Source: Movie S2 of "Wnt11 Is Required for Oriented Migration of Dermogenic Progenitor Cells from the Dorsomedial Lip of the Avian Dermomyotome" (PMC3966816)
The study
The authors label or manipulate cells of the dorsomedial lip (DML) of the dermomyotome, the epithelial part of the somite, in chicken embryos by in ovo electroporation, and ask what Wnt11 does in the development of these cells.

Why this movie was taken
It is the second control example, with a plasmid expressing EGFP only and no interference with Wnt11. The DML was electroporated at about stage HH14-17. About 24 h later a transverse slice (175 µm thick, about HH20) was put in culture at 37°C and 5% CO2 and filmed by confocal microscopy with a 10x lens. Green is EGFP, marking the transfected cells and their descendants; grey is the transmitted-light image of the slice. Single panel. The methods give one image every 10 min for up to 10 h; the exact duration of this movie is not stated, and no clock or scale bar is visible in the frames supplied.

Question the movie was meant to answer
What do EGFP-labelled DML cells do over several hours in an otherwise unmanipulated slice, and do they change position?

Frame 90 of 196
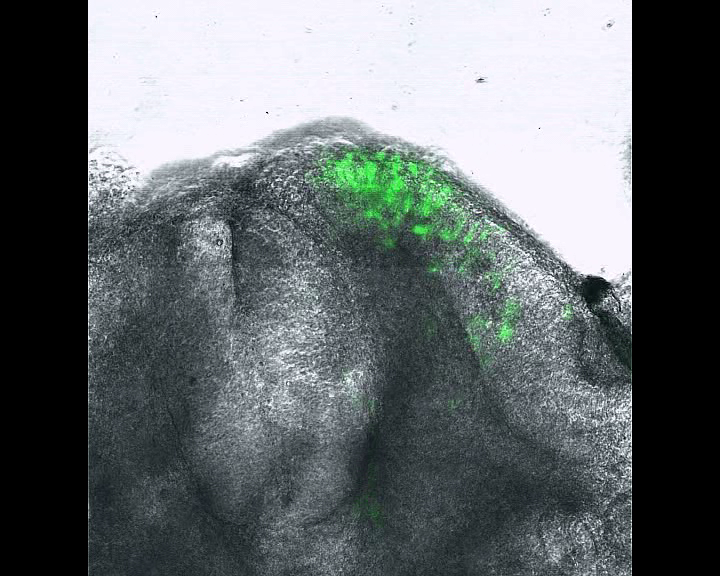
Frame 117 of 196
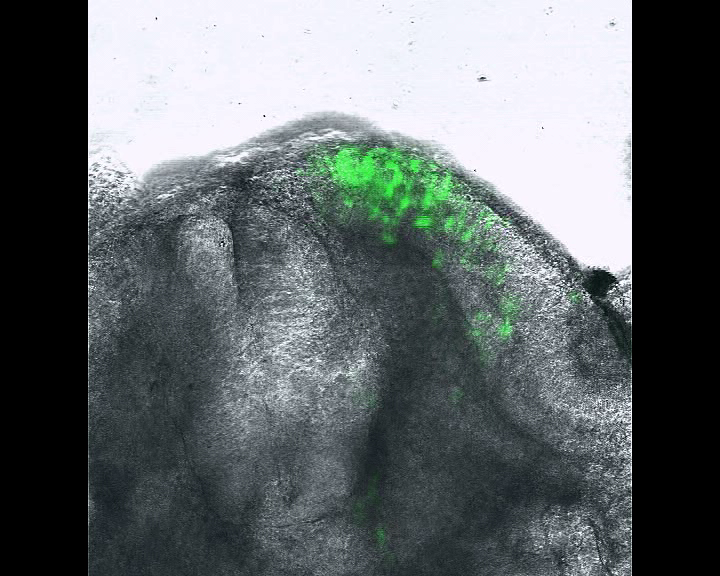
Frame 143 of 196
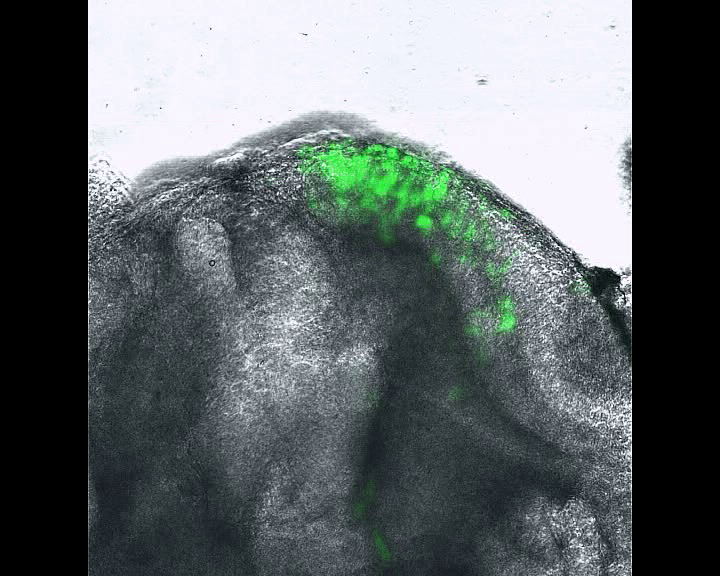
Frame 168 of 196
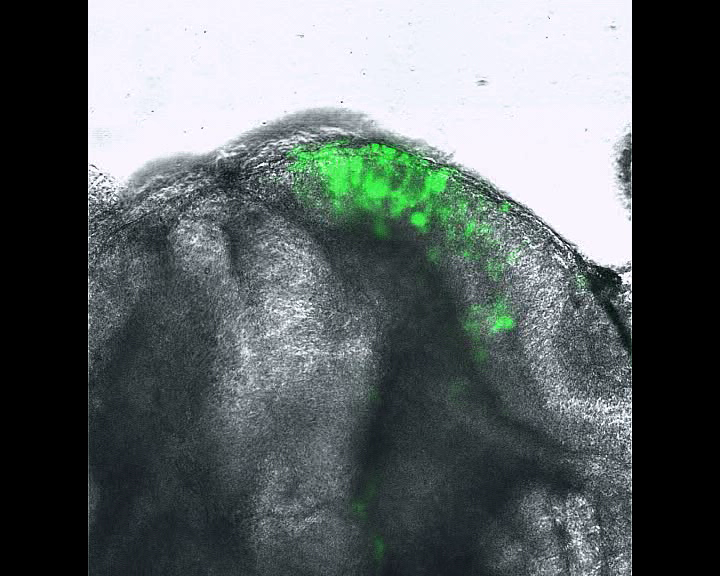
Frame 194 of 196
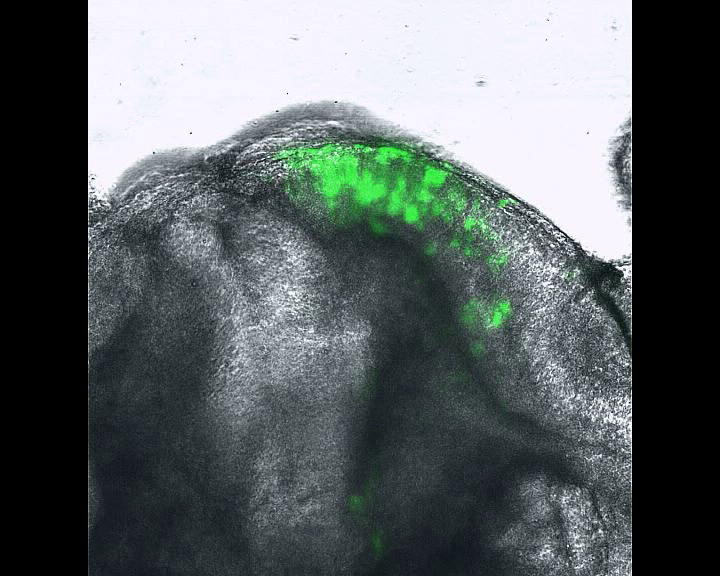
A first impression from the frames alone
Labelled and unlabelled dorsal mesenchyme move medially together over the neural tube. Seen: the medial edge of EGFP approaches the midline gradually, and unlabelled texture ahead of it moves much the same way, while the neural tube lumen moves less. A thin labelled layer overlies the shoulder of the tube by the end. Established: the dermis of the back forms over the neural tube. Inference: a cohesive layer may be carried medially rather than individual DML cells crawling ahead. In a control movie this matters, because a change in medial spread after Wnt11 interference could reflect tissue mechanics rather than cell-autonomous migration.

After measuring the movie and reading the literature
Labelled cells partly ride a sliding tissue layer
In one control chick slice, unlabelled tissue ahead of the green cells slid over the spinal cord and can account for roughly half of the green edge's apparent inward migration, but the sliding ran on past the midline and went the other way in the second control slice.

This control movie is offered as showing cells of the dorsomedial lip migrating medially to make dermis over the spinal cord. The first reader suspected they are carried by the tissue around them. In this one slice the shared movement is real, but it explains only part of the advance, and its cause is untested.

Focus jumps at frames 69-72 and 87-90, so I used frames 91-194. Unlabelled tissue ahead of the label moved 27 px (10 of 18 patches), the medial label 21 px, the label centre 12 px; the mid neural tube moved 2 px the other way. Movement fades with depth. Rotation of the tube predicts only 7 px there, background drift is small in x, and the tracker recovered inserted shifts.

Several measurements speak against pure carriage. The green edge moved farther than the tissue: passive transport fell short in 18 of 18 tests and gave on average about 55% of the advance. In a frame moving with the tissue ahead, the front still gained 13-18 px in the two shallow bands, though almost nothing in the third. The remainder could be crawling, brightening, stretching or cells entering focus. The label centre lags the tissue ahead, so the layer is not rigid.

Two facts weaken the developmental reading. The layer slides past the midline, and the opposite dorsal layer moves 18 px the same way, away from the midline (5 of 18 patches). In the other control, S1, label and unlabelled tissue move together but away from the tube (39 and 34 px against 19). In the two Wnt11 movies the label also moves away from the tube; neighbours are sparsely tracked, agree only in part in S4, and tissue ahead does not follow the label in S3. Medial direction repeats in 0 of 3 movies. I lean to deformation of a cut slice; focus drift and normal convergence remain possible.

The paper reports migration in 5 of 5 control movies and its absence in 3 of 3 Wnt11 movies, with no unlabelled reference in the passages read. Its time-lapse figures show the S1 and S3 slices, not this one. A medaka study favours Wnt11-dependent active guidance, so crawling is plausible. The paper's text also reports labelled cells above the neural tube in 5 of 5 later embryos; that does not depend on these movies. The caution is narrow: movement of green cells in this movie should not be read as migration without an unlabelled reference. A decisive test would track labelled and unlabelled nuclei in 3D in uncut embryos.

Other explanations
1. Crawling of DML cells through still tissue as the whole explanation: about 10%, since tissue ahead moves 27 px. Crawling as the source of the extra front advance: about 45%; brightening (99.5th percentile 99 to about 130), cells entering focus, division and stretch are alternatives.
2. Label pushes or pulls the layer: about 10%. Pushing fits poorly, since tissue ahead moves more than the label centre; traction by front cells is not excluded.
3. Whole-slice rotation or stage drift alone: under 5%.
4. Focus drift through oblique structures or slow flattening: about 20%; not separable from in-plane sliding in one plane.
5. Normal collective dermal convergence on the midline: about 20%. Direction fits on the labelled side; the far side and S1 go the other way.

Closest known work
PMC3966816 (source, opened in part): same movies, read as oriented migration of DML cells; no comparison with unlabelled tissue in the passages read.
PMC6130874 (Correction, opened): figure order only.
PMC9075960 (medaka, eLife 2022, opened in passages): nearest other paper. Dermomyotome cells with Wnt11-dependent protrusions guide the epaxial myotome over the neural tube; it contrasts active movement with passive muscle growth and favours active. Different animal, tissue and intact embryos.
PMC7648088 (search opening only): collective fascia fibroblast movement in wounds.
Left as new: a measurement, in one chick slice, that unlabelled dorsal tissue moves with the labelled cells. Nine searches found no such measurement; they cover open papers' titles and abstracts only.

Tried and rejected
Rotation, stage drift and tracker bias as sole causes. Frames 69-90 were excluded for focal-plane change.
Carrying frame-91 green by grey flow raised correlation with frame 194 from 0.76 to 0.88, but red-channel texture inside the label is dimmed by green, so those tracks are not independent.
First-draft claim that co-movement repeats in 3 of 3 movies: withdrawn. S3: roof tissue +1.6 (4/20) stayed near the tube (+5.4, 2/20; +11, n=17) while the label went -13.2 (14/19); only lateral neighbours matched (-15.5, 2/20; -16.3, n=7). S4: x matched (unlabelled +83.9, 3/20; label +80.4, 9/20; tube +68.3, 3/20) but y did not (65.6 against 85.0).
Checks gave no output, apparently timed out, and were repeated smaller. No micrometres or hours are given: no scale bar or clock.

